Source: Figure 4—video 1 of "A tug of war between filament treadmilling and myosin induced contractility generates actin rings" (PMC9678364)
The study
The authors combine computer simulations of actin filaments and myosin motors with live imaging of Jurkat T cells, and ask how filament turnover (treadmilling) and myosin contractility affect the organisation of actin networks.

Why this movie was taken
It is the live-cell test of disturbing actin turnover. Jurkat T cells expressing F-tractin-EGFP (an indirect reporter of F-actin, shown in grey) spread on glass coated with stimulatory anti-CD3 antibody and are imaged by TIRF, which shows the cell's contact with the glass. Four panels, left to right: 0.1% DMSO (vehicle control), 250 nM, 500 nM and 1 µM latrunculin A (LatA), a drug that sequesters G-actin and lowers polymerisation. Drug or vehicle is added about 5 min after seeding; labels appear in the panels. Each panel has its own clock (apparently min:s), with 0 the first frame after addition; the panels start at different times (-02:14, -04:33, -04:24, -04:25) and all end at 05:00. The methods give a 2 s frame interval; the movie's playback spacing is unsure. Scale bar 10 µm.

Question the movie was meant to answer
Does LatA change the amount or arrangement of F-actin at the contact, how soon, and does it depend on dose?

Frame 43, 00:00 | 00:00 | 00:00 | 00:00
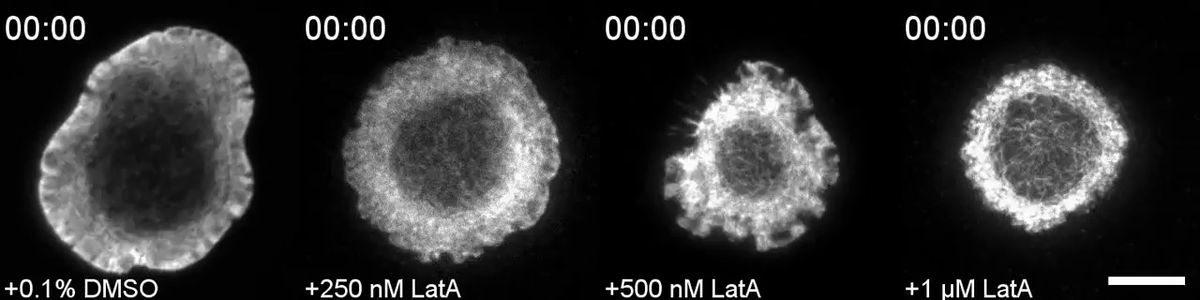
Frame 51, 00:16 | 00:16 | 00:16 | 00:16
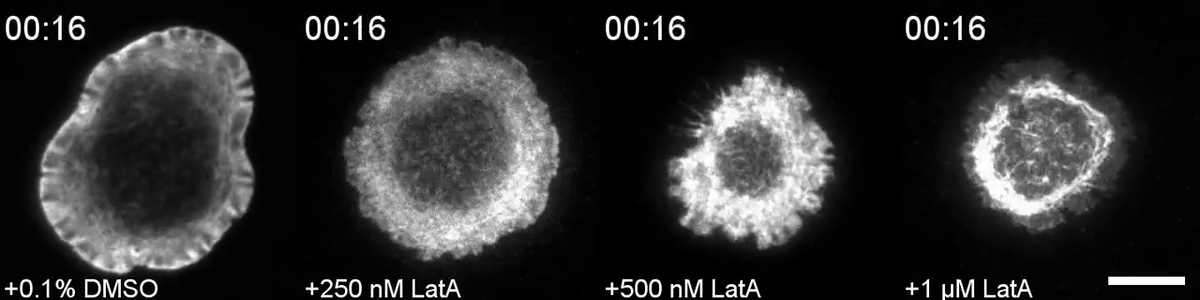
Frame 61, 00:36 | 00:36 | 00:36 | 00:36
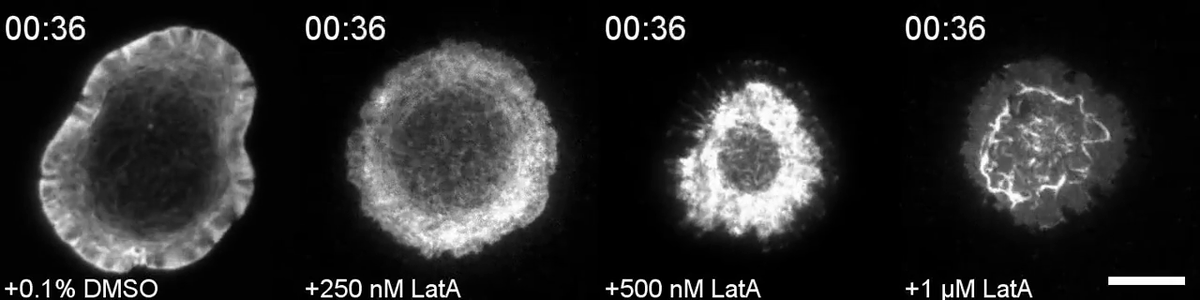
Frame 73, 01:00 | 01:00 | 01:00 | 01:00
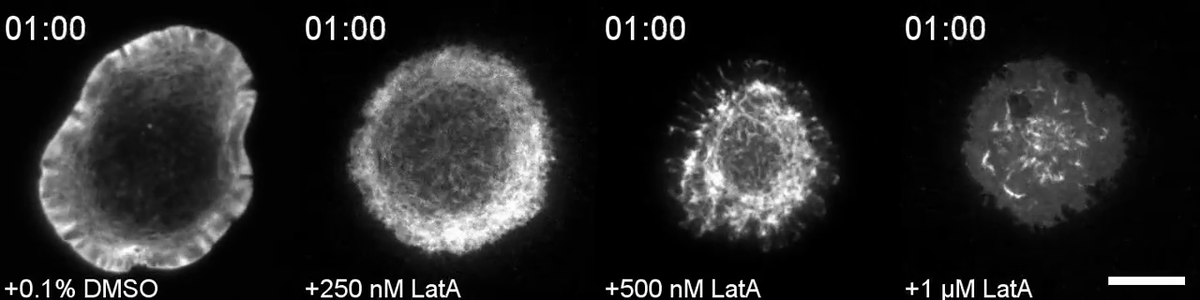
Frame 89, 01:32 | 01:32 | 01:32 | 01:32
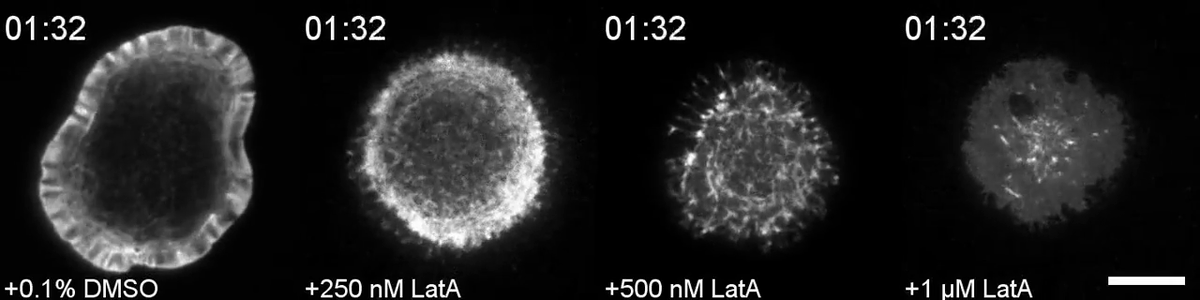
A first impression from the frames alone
The central F-actin cluster forms from the cell's own central filaments, not from the collapsing ring. Seen: curved and partly radial filaments already fill the centre at 00:00. They gather into bright clumps by 00:16-00:36 while the ring is still a large loop. The ring then breaks and fades near its own radius, and by 02:20 the clumps have tightened into a small cluster that dims without spreading. Known: myosin can gather poorly turning-over filaments into clusters or asters, and a simple ring-collapse picture would move ring material inward. Inference: two actin populations respond separately. The ring is lost in place once it is no longer connected, while a central linear population is locally gathered and is more LatA-resistant. The end state could look like a collapsed ring without being one.

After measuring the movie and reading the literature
Central actin clumps form mostly in place
In one drug-treated T cell, 11 of 15 actin clumps left near the centre traced back to spots already inside the outer ring just after the drug was added, while the ring shrank, broke, mostly vanished and supplied about a quarter of the clumps.

First, what could not be tested: there is one cell at 1 uM, a missing minute during drug addition, one total-F-actin marker and no myosin image with the drug. Origin of the actin molecules and mechanism therefore stay open.

A T cell on stimulatory glass builds a thick actin ring around an actin-poor centre. The source paper adds latrunculin A and reads the result as the ring collapsing to the centre. The first reader proposed that the central cluster forms from the cell's own central filaments and the ring is lost in place. The first half is mostly right for this cell; the second is wrong.

Fine filaments fill the centre at the first post-drug frame and become discrete clumps within about 24 s, while the ring is still a closed loop near 7 um. Only 1 of 19 early central tracks moves in faster than 10 nm/s, against roughly 74 of 95 ring tracks. Traced backwards, 11 of 15 clumps present within 4 um at 02:20 start within 4 um; 4 of 15 start further out, two at 6.6 and one at 8.6 um. The same tracker sends 48 of 48 ring spots back to the ring, though it is biased towards finding things in place.

The ring really contracts, about 1.4 um by 42 s, then thins, snaps and loses most of its signal, 1580 to 182 thousand units by one minute. At least three remnants reach the cluster. The later tightening is mainly disappearance of outer clumps.

Results against a purely central origin: those 4 clumps; a 73% rise in central signal after time zero, which freed probe, new material or a few per cent of the ring could supply; and central texture that decorrelates to 0.15 by one minute. The filaments may themselves be a drug effect, because central texture sharpens across the missing minute in 3 of 3 drug-treated cells and not in the single control. The cluster is absent in 0.25 and 0.5 uM cells (0 of 2). Myosin gathering is untested, and the untreated centre is poor in myosin.

The paper reports collapse and clusters but, in what I read, not where the clumps come from, and Fig 4 shows no 1 uM images. In this cell its index falls almost as far with the centre frozen (0.35 against 0.31), and equally if a motionless ring fades to 10%. Local nodes under latrunculin are known in other cells. This is a modest new case; photoconverting ring and centre separately would decide it.

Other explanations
1. Ring collapse is the main source (the paper's reading). For: real inward ring motion, at least three remnants arriving, 4 of 15 clumps at 02:20 traced to r>=4 um, and a ~5% transfer would be enough by mass. Against: 11 of 15 trace to the centre, clumps appear before remnants arrive. About 0.2 as main source; near certain as a minority source.
2. Probe or monomer redistribution: F-tractin freed from the ring brightens remaining filaments. For: central rise 115 -> 199 k coincides with ring loss, and the 500 nM centre also brightens, 76 -> 94. Against: discrete clumps form and the pattern changes. About 0.4 as a large contributor to brightening; compatible with the best explanation.
3. Refocus or changed contact during the unrecorded minute reveals the filaments. For: jump at the splice. Against: no sharpening in the 1 DMSO cell, sharpening in 3 of 3 LatA cells. About 0.2; bears only on whether they pre-date the drug.
4. WASP/Arp2/3 foci, or actin from above the TIRF plane. Not testable with this marker; about 0.1 to 0.15.

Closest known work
PMC5070803 (opened) is the nearest independent result: LatA 200-800 nM in MEF/HeLa, stress fibres retract and disappear, then micron-sized actin nodes appear, about half overlapping DAAM1. Same: bundles lost, local nodes seen under LatA. Differs: cell type, later time points (e.g. 50 min), no ring-versus-centre comparison.
PMC9678364 (opened, source): same cell and drug; reports collapse and clusters, not origin.
PMC5584170 (opened): in S. japonicus latA removes ring F-actin and myosin light chain forms clusters. Differs: yeast cytokinetic ring, no central population.
PMC4355629 (opened): WASP-dependent actin foci in T-cell synapses, lost with CytoD; possible identity, untested.
PMC5316839 (opened): Arp2/3-driven, myosin-independent asters in HeLa; caution against assuming myosin.
PMC4956410 (opened): no latrunculin match. PMC5788506 (abstract only): disassembly-driven contraction in starfish oocytes. PMC5119937 not available.
LEFT AS NEW: the count of where the central clumps trace to in one LatA-treated T cell, and that the collapse index cannot tell transport from loss in that cell.

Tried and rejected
Ring fading without moving: rejected (PIV and ridge). Strong inward gathering of central clumps: not found, only ~0.1-0.2 um by 00:42. Purely central origin: rejected, 4 of 15 clumps trace to r>=4 um. Focus or gain artefact affecting all panels at the splice: not supported, DMSO sharpness unchanged. Repeat at 250/500 nM: 0 of 2; the 500 nM cell breaks into filaments scattered over the contact. My first mass figures changed haze correction at frame 71 and were replaced by a fixed-haze run; the conclusion on ring loss is unchanged, but the central rise is now +73%. PIV windows overlap, so its errors are too small and are not relied on. Up to 815 clipped ring pixels around 00:16.

